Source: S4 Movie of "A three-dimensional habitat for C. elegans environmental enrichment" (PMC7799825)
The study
The authors make porous three-dimensional scaffolds from apple slices stripped of their cells with detergent, sterilised and seeded with E. coli, and keep C. elegans on them for many generations. They compare habitat occupancy and dauer behaviour on scaffolds and on standard flat agar plates. Dauer is an arrested, thin-bodied larval stage.

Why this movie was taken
It is part of the description of how dauers behave on the scaffold, here in the presence of an experimenter's pick, the hand-held tool used to move worms. The animals are wild type (N2), from plates kept at 20°C; the paper's dauer counts used 21-day-old plates, but the age in this movie is not stated. It is a single greyscale view with no fluorescent marker shown, 22 frames of 688 by 516 pixels. Only a thin layer is in focus. No clock or scale bar is visible in the frames supplied, and the frame interval is not given.

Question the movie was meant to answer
What do dauers on the scaffold do when a pick is brought near them?

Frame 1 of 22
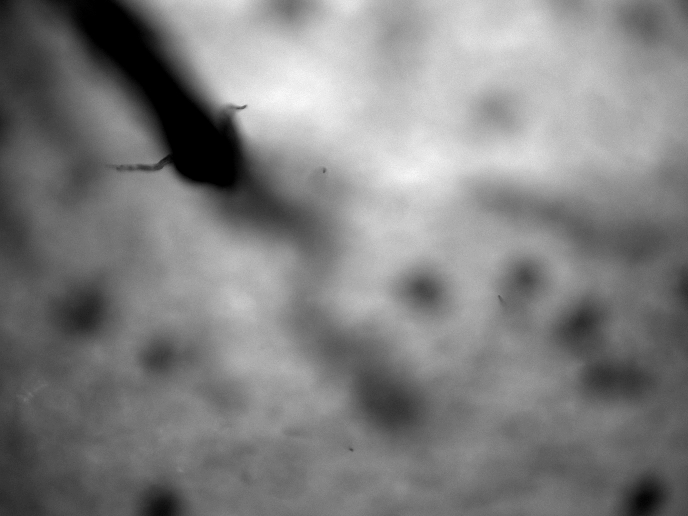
The system is a population of dauer larvae on a decellularised apple scaffold, meeting an object that could carry them away. In other work, crowding pheromone, scarce food and warmth lower insulin and TGF-beta signalling, and larvae enter this non-feeding state, with a sealed mouth, a tough cuticle and a radially shrunken body. Dauers are also known to nictate, alone or in groups (PMC8607169): they climb a projection, stand on their tail and wave, a behaviour that needs the cholinergic IL2 sensory neurons of the head and helps them board passing animals. A porous scaffold provides raised surfaces for this. The pick tests whether dauers ignore touch, flee it or grip the tool as they might a carrier.

The pick already lies across a scaffold peak, and a dauer standing on that peak is probably touching it or nearly so. A short, curved filament projects past the metal from a blunt spur and is most likely this larva's free end, because a companion recording of the same field without the pick shows a slender, upright dauer on the same peak. Here the end is bent over, away from the tool. The kinked strand on the tool's other side is as thin as a worm but is most likely scaffold, since it has the same kinks in that recording and runs into the peak. A small dark point beside the peak may be another raised larva seen end-on. Head and tail cannot be told apart, and one frame cannot show waving.

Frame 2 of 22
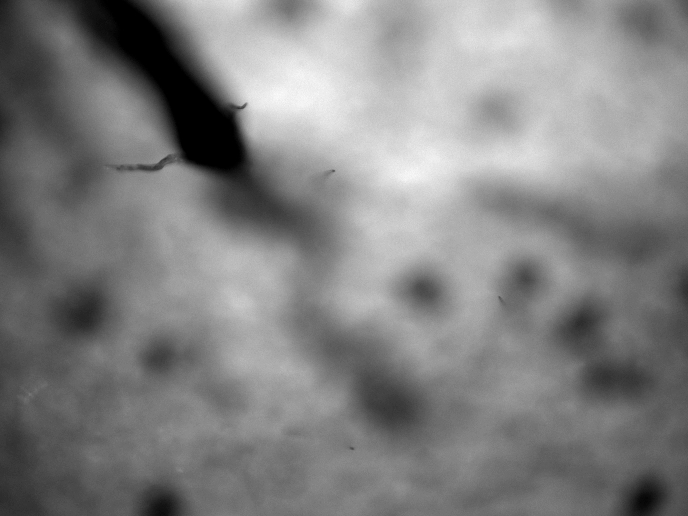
The dauer on the peak keeps its perch and probably bends its free end slightly while the pick slides across it. The short filament stays in place as the blunt spur beneath it, the top of the scaffold peak, becomes largely covered by the metal, and its curve deepens so that the end tips upward. Body-wall muscle could be doing this, but a tilt through the thin focal layer would look similar. The larva neither withdraws from the tool nor reaches for it.

The kinked strand on the other side holds its posture while the pick shifts, so the tool is not carrying it. As the tip draws back a little, more of the strand comes into view, with a second bend beside the metal, which fits scaffold anchored to the peak.

Ahead of the tip, beside the peak, the small dark point has become a slanting streak, probably the end of a raised larva swinging through the focal layer. This would fit nictation, but two frames cannot establish waving, and no larva visibly flees or boards.

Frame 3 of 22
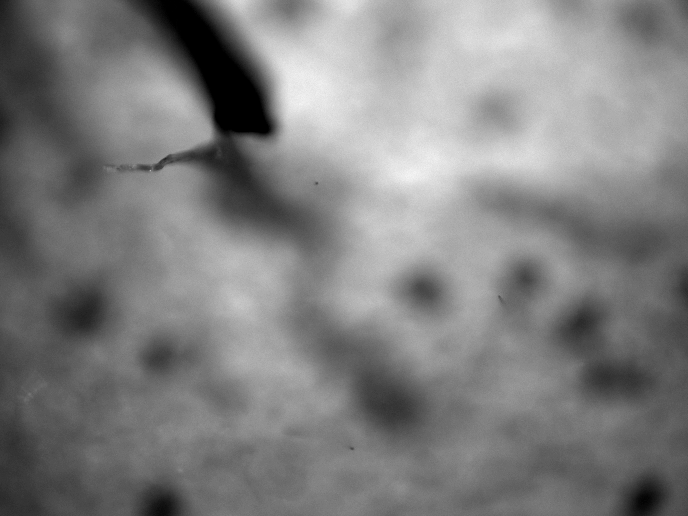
The withdrawing tool now uncovers the scaffold peak that serves as the dauers' perch. The kinked strand runs unbroken into a thicker, blurred stalk, which narrows upward to meet the metal tip. The strand has kept almost the same place and bends for three frames, so it is anchored to the stalk and shows no sign of muscle-driven movement. Decellularised tissue, perhaps dried into a strand, explains it best; dauers elsewhere can nictate in groups, but no separate bodies can be resolved here.

The small streak ahead of the tip has shrunk to a dot and shifted back toward the stalk, after going from dot to streak earlier. That strengthens the case for a raised larva swinging its free end through the focal layer, as in nictation. The hooked end of the dauer on the peak is no longer visible, probably hidden by the pick; nothing shows that it boarded or fled.

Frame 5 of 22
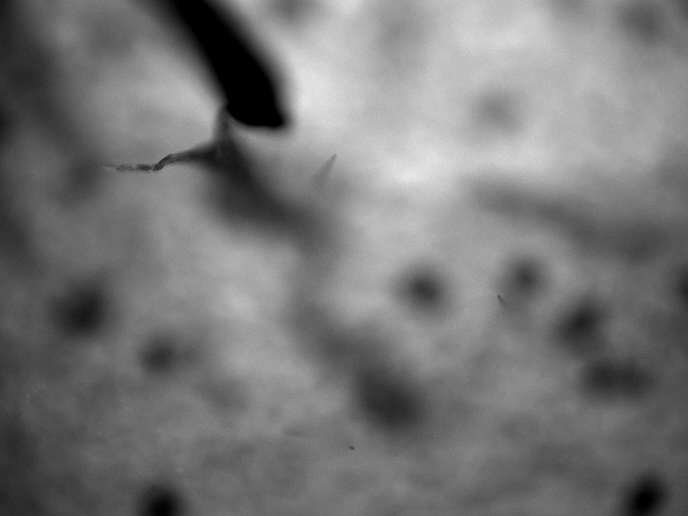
The raised larva ahead of the tip is probably nictating. It stayed almost end-on as a dot at first, then tilted to show a slender, pointed end, with the rest of its body sinking out of focus toward the scaffold. This is its second dot-to-streak swing, and the pick does not visibly touch it. Other fine marks in the same focal layer kept their place, so a focus shift is unlikely. Body-wall muscle is probably swinging the free end while the tail holds on, although air movement could contribute. Nothing shows that the pick triggered it, and the same larva swings in the same way in the companion recording made without a pick.

The stalk now shows a fork. One arm is the scaffold strand, still in the same posture; the other is the peak, whose tapering tip leans to the edge of the metal. That tip is probably the perched dauer, hooked over toward the metal's edge and touching it or lying behind it; a moist film drawn out by the tool is also possible. The unmoved junction shows that the base remains anchored, and no larva has clearly boarded.

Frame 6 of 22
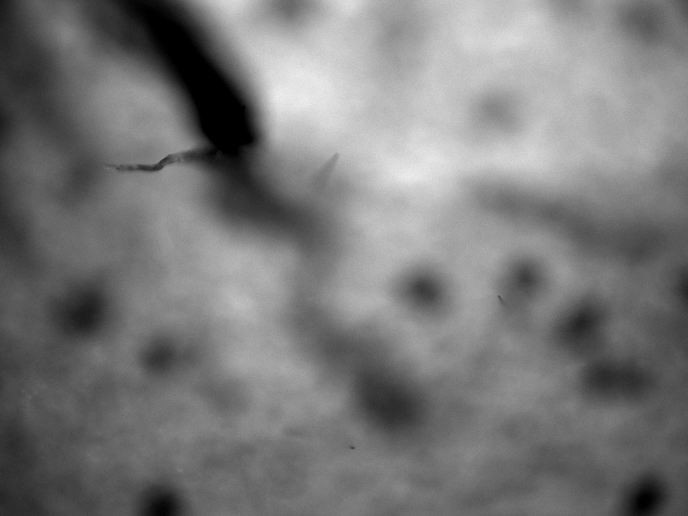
The raised larva ahead of the tip has probably paused. It keeps the same slant and pointed end, with only a slight shift, even as the pick moves away from it toward the stalk. Nictating dauers elsewhere alternate waving with still periods, so a pause would fit; here the larva shows neither pursuit nor escape.

The pick has come back down onto the fork of the stalk and now covers the peak, so the perched dauer is probably being touched again. Dauers elsewhere can be roused into fast forward movement by mechanical stimuli (PMC8607169), but the metal hides this larva and its response cannot be seen. Its disappearance is therefore no evidence of boarding. The side strand keeps its kinks and its outer end stays in place despite the contact, which fits scaffold rather than a touched worm.

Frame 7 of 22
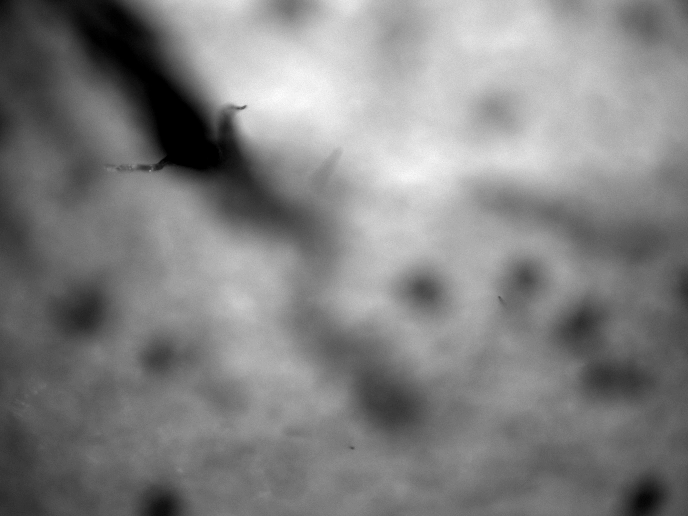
The dauer on the peak has stayed at its perch through renewed contact with the pick. As the metal slides sideways off the peak, the peak stands upright from the same junction and ends in a slender, smoothly hooked tip. The larva was therefore hidden before, or was bent and sprang back, rather than carried away. The hook matches the short filament of the first frames in place and shape, so the blunt spur beneath it is the peak and not part of the pick.

A smooth hook suits a larva's flexible body better than the angular kinks of the side strand do. The larva's near-unchanged posture would fit an immobile phase of nictation, and the companion recording without the pick also shows a nearly still dauer on this peak. The tip points away from the metal, with no sign of reaching for it.

The pick now covers the strand's inner part, yet its outer end stays put. The raised larva ahead barely shifts, consistent with a continuing pause.

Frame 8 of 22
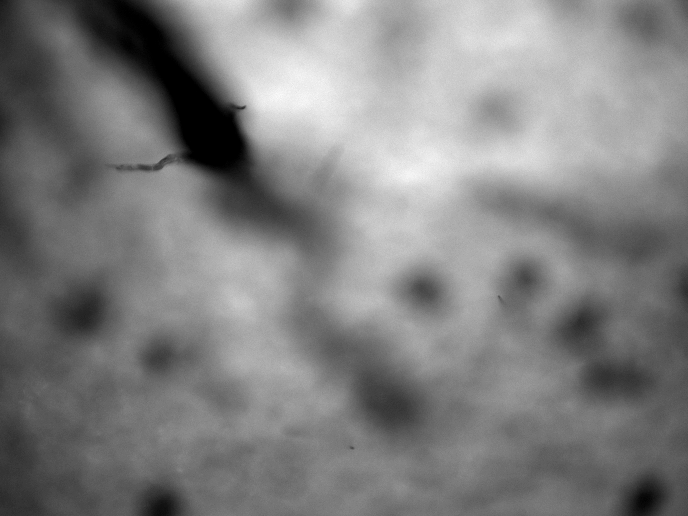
The perched dauer stays on its peak as the pick sweeps back across it, and nothing boards or flees. The metal now hides most of the peak, but the hooked tip projects past the far edge in the same place and with the same curl. The larva has not visibly bent by itself, so it is probably in a quiescent phase, neither escaping from nor searching toward the tool.

The scaffold strand's inner part is uncovered again, with its kinks and outer end essentially unmoved. Its translucent, uneven width would fit damp or drying plant tissue; the lost surface glints probably reflect altered lighting near the pick.

The raised larva ahead has become fainter and narrower at nearly the same angle. It may be tilting slightly out of the focal layer, but the change is too small to count as renewed waving.

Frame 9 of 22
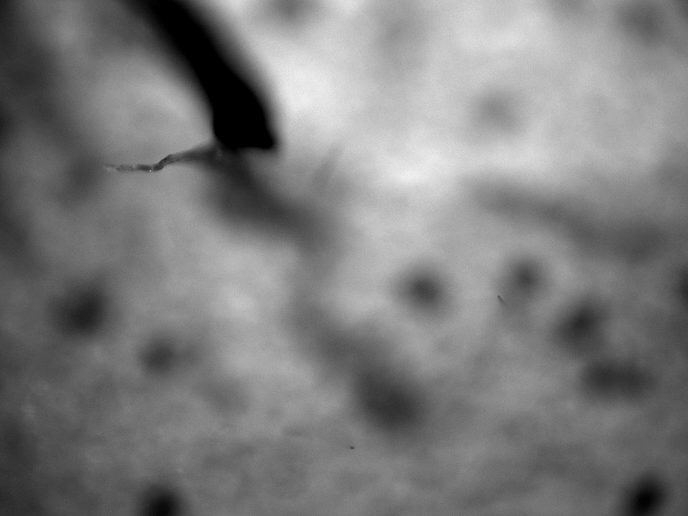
The anchored scaffold shows no response of its own as the pick sweeps across it again, and no dauer visibly boards or flees. With the metal shifted off it, the side strand is exposed almost to the junction: it widens steadily inward and merges with the stalk. A single dauer tapers at both ends and stays narrow between them, so this broad base fits a strand of scaffold. Its kinks and outer end have not moved, so there is no sign of muscle-driven bending. The glints have returned as the metal moved away, which supports altered lighting rather than a change in the strand.

The perched dauer's hooked tip is no longer visible, but the pick now covers its former place, so it is probably hidden. The tool's exposed edges carry no recognisable larva. The raised larva ahead keeps its slant, consistent with a continuing pause.

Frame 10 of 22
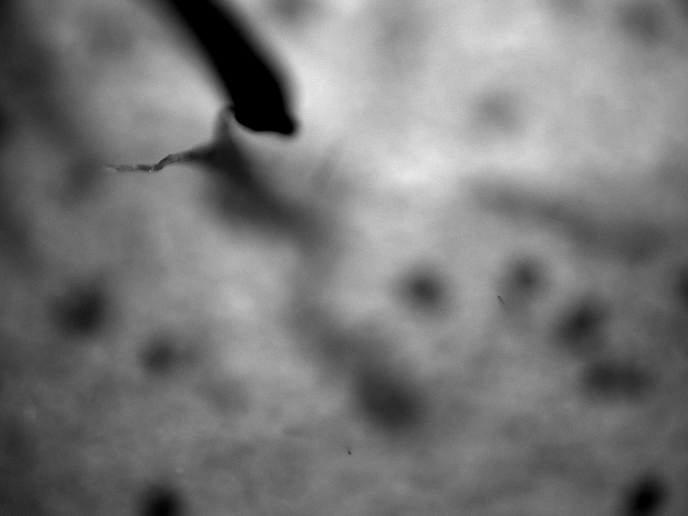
The dauer on the peak is again exposed as the pick backs away, and its curled tip now lies against or behind the metal's edge. This confirms that the pick had hidden the larva in the previous frame rather than carried it off. The pick had been on the peak's other side when the tip seemed to point away, so the same fixed hook could account for both views without the larva reaching. The broad lower part of this arm is the scaffold peak and only its slender end is the larva, which agrees with the dauer seen on this perch in the companion recording. Contact with the metal is now close enough for a moist film or a grip to form.

The raised larva ahead keeps its slant, extending its probable pause. Beyond the stalk's blurred base, another small point has shifted slightly and gained a fine streak. It may be another dauer tilting its free end, though drifting debris remains possible. Nothing visibly boards or flees.

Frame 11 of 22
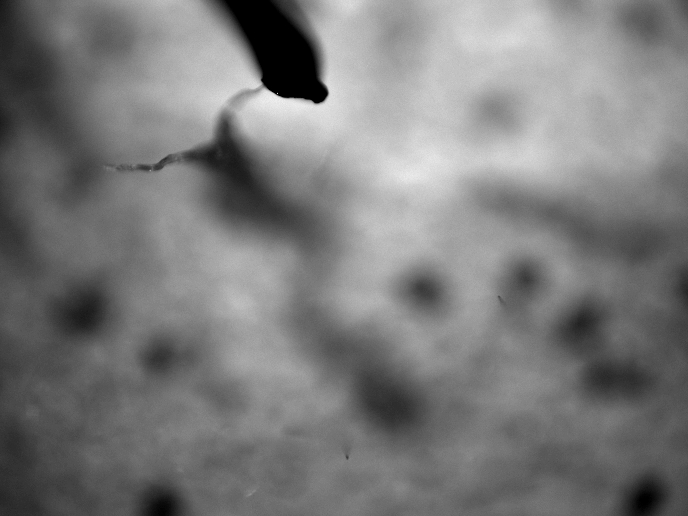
The perched dauer now spans the gap to the retreating pick, the strongest sign so far that it may be transferring. As the metal moves away, the slender tip lengthens into a pale, smoothly arched strand that narrows to meet the near corner of the tool, while its base stays on the scaffold peak. The larva's earlier hooked posture cannot explain this: its body has been drawn out or has extended toward the metal. It may be holding the tool, or surface tension in a moist film may be sticking it there. The strand arches instead of pulling straight, so it is not taut. The larva has not clearly left its perch.

The scaffold strand does not follow. The raised larva ahead has ended its pause: its body fades and shows a thin bright edge, as if its free end is turning out of the focal layer. The small point beyond the stalk's base has shifted again and now shows two faint streaks, which favours another dauer waving, perhaps blurred by its own motion.

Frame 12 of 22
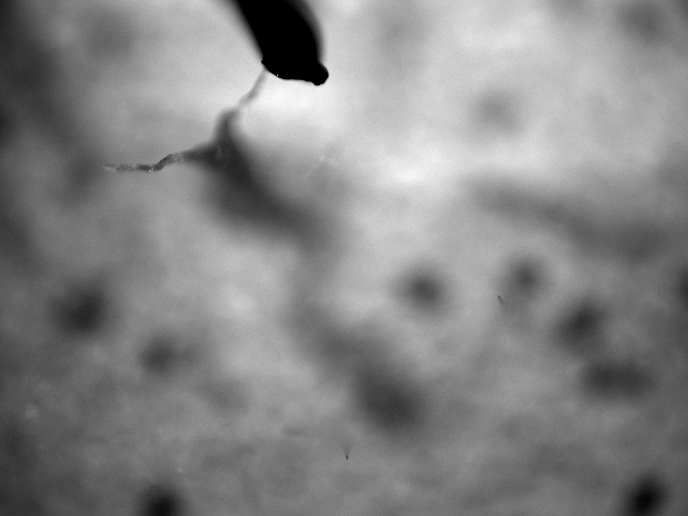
The dauer is now bridging the peak and the pick under gentle tension. As the metal retreats, last frame's arch pulls out into a nearly straight, slightly kinked body, still joined to the same corner of the tool and to the top of the peak. Its visible length grows modestly, by at most about a fifth, so the pick has mostly taken up slack and perhaps drawn out a little more of the body. A dauer with its tough cuticle could carry this pull; a purely liquid bridge seems less likely.

The contact at the metal is real and holds load, probably through a moist film or through the larva gripping it. At the other end the larva keeps its hold on the perch, and the top of the peak bends slightly toward the pull, while its base and the side strand stay anchored. No dauer has visibly crossed over.

The raised larva ahead has become still fainter, with bright flecks where its body was, which fits continued turning of its free end. The small point beyond the stalk's base has returned to one faint streak, compatible with slight waving but weak evidence.

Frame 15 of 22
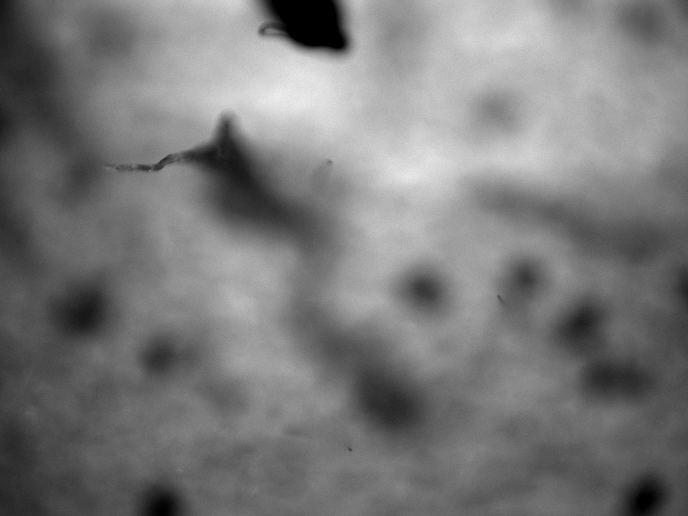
A dauer has now transferred from the scaffold peak to the pick. The bridging body first arches, then throws itself into a tight S of even width with mottled contents, and finally rides off as a folded loop against the retreating metal. The gap to the peak had not narrowed when the S formed, yet the exposed body was at least a fifth longer, so slack alone is a poor explanation and more of the larva had come free of its perch or the tool. Alternating contraction of dorsal and ventral body-wall muscle probably bent it as its hold loosened, while a moist film probably helped hold it to the metal. Whether it actively boarded or was stuck and lifted remains unsettled.

The scaffold keeps a short, bare peak and its unmoved side strand. The raised larva on the flank is swinging again: nearly invisible at first, it returns as a blurred slender body and then brings a dark tip into focus. The small point beyond the base swings out into a slanting streak and back to a dot, strengthening the case for a waving dauer there.

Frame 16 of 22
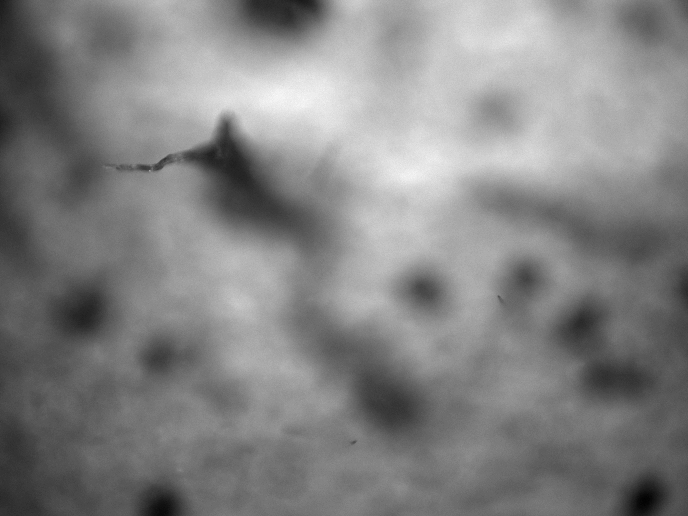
The larvae left on the scaffold keep moving as the pick lifts away with its passenger. The raised larva on the stalk's flank has lost its focused, bent tip and now shows as a straighter, faint streak reaching a little farther from the scaffold. The side strand stays sharp, so the larva moved its free end out of the focal layer. Body-wall muscle probably straightened and swung it while its tail held on, as in nictation. Air stirred by the pick could contribute, but the same larva swings this way in the companion recording without a pick, so the tool is not needed.

The small point beyond the stalk's base has shifted and become a short streak at a new slant, further support for a waving dauer. A slanted mark farther off keeps its pose; at that place the companion recording shows another dauer raising and lowering its body, so it is probably a larva at rest.

The pick has blurred and nearly left the view. Its looped larva no longer shows, so whether it stays aboard cannot be followed. The bare peak and the strand have not changed, and nothing reaches after the tool.

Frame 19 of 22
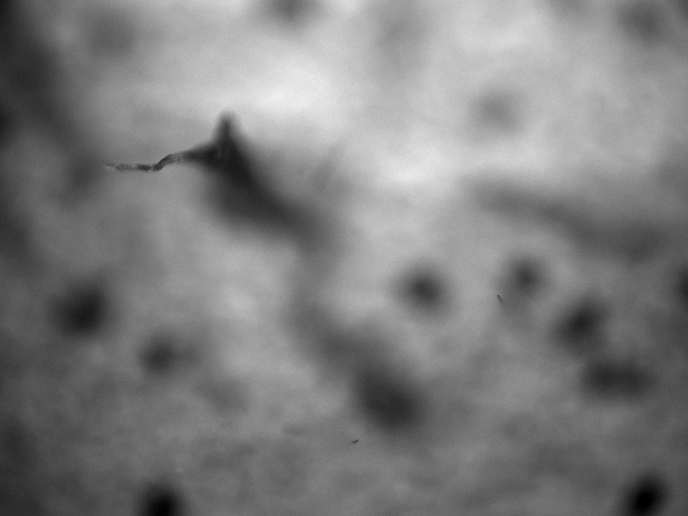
The remaining larvae settle as the pick leaves, and none follows or reaches for it. The larva on the stalk's flank first brings its tip partly back toward focus, then sinks to a faint, straight streak, its movement shrinking from frame to frame. The larva farther off holds its slant, its end shifting barely at all. The small point beyond the stalk's base has shifted slightly and lies flatter, which is too little to count as a wave.

This quiet could be the still phase that alternates with waving in nictating dauers elsewhere. Its timing, just after the tool's departure, would also fit air or vibration from the pick adding to the earlier swings, but such swings occur on this scaffold without a pick, so the tool cannot be their only cause.

The side strand keeps every kink even when undisturbed, as scaffold should. The bare peak shows no replacement for the larva that left.

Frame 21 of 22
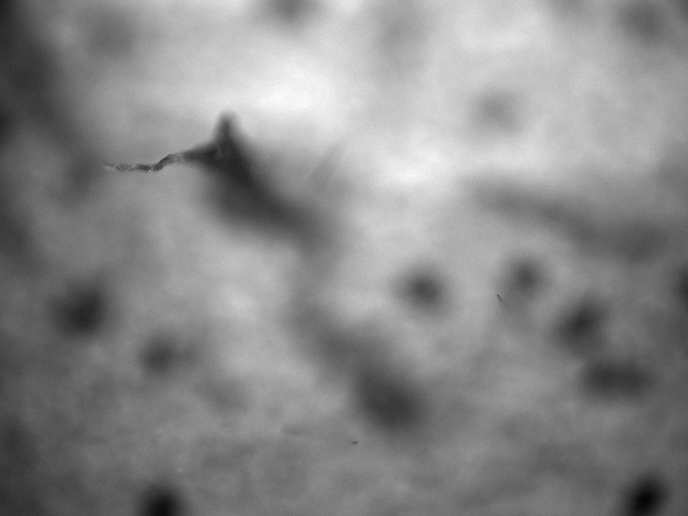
The larvae left on the scaffold stay quiet with the pick gone from view, and no dauer visibly resumes waving or reaches for the departed tool. The larva on the stalk's flank remains a faint, nearly straight streak, with shifts too slight to count as a swing. The larva farther off keeps its slanted pose, and the small point beyond the stalk's base barely changes.

This fits still phases of nictation, in which body-wall muscle can hold a dauer raised while its tail grips the scaffold. Without the frame interval, the quiet may be too brief to show whether the pick's departure played any part.

The bare peak and the kinked scaffold strand are unchanged, so the departed larva has no visible replacement.

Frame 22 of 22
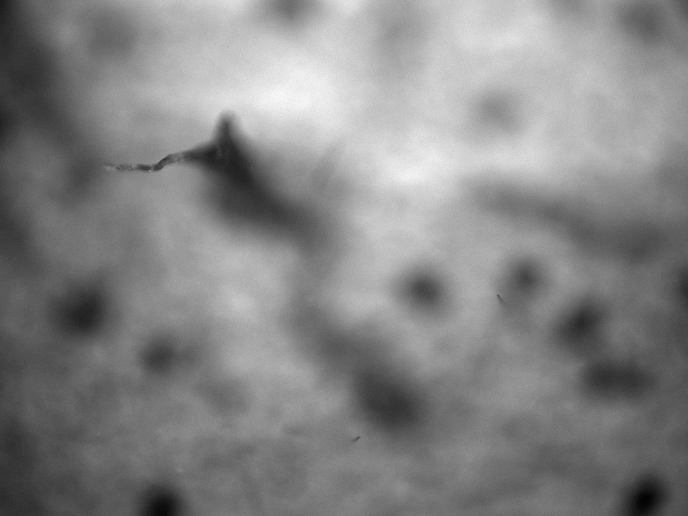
The small larva beyond the stalk's base has probably begun a small swing of its free end, now with the pick out of view. Its flat dot lengthens into a slanting streak, about half as long as in its widest earlier swing, while the side strand, the bare peak and the larva farther off hold their places in focus, so a focus shift is unlikely. Body-wall muscle probably drives this tilt while the tail holds on, as in nictation elsewhere; a stray draught remains possible. Movement after a quiet spell, with no tool present, fits the spontaneous waving of dauers on this scaffold in the companion recording.

The larva on the stalk's flank shows no change large enough to count as a swing.

For the movie's question, the larva perched on the peak transferred to the pick after repeated contact, with active boarding and passive sticking unresolved. The others neither clearly fled nor pursued it, and their waving does not require the tool.

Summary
Dauers are arrested, non-feeding larvae. In other work they stand on projections and wave (nictation), which helps them board carriers. Here a scaffold peak, with a kinked strand of scaffold at its side, is the perch. A companion recording of the same field without the pick (S2 Movie) shows a nearly still dauer on this peak and others waving around it. No time scale is given, so times are frame numbers.

In frames 1-10 the pick repeatedly crossed the peak, while the perched dauer's hooked end stayed in place whenever it was visible. In frames 11-12 this larva bridged the peak and the retreating metal, first slack, then nearly straight. In frames 13-15 it arched, bent into a tight S and left as a loop on the pick, leaving a bare peak.

On the peak's flank, a second dauer swung between dot and streak in frames 1-5, held a slant to frame 10, swung again in frames 11-17 and then settled. Another small larva beyond the base waved most widely in frames 13-14 and tilted slightly in frame 22. A slanted mark farther off hardly moved here but is a moving dauer in the companion recording. The kinked strand never moved.

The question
The movie answers this partly. The dauer on the peak did not leave its perch during repeated contact (frames 1-10); it then bridged to the pick (11-12) and rode off on it (by 15). Its S-shaped bending suggests a live, moving animal, but whether it gripped the metal or was stuck by a moist film is unresolved. Its neighbours neither clearly fled nor pursued the tool. They wave in the companion recording without a pick, so waving does not need the tool. This movie cannot show that the pick changed how much they wave, because it has no period before the pick's arrival and no known frame interval.

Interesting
1. The departing dauer stayed attached at both ends under gentle pull. Between frames 13 and 14 the gap stayed the same while the exposed body became at least a fifth longer and bent strongly. It may switch its grip from perch to carrier. I am fairly sure of the bending, unsure of the switch. Compare live, paralysed and dead dauers touched with dry and wet picks, filmed at high speed.

2. The flank larva's movement faded as the pick left, and the base larva tilted again only in frame 22. This could be ordinary alternation of waving and stillness, or stirring by the pick added to it. Swings without a pick favour the first, with moderate confidence. Film enclosed scaffolds before, during and after mock approaches, with and without IL2 neuron function.

3. The larva that was carried off was the still one on the highest perch, not a waving one. Perch position and contact may matter more than waving once a carrier arrives; with one transfer this is a guess. In other work, dauers with defective IL2 cilia and nictation were not carried by flies (PMC10556881). Present the tool equally often to still and waving dauers at matched heights and count transfers.

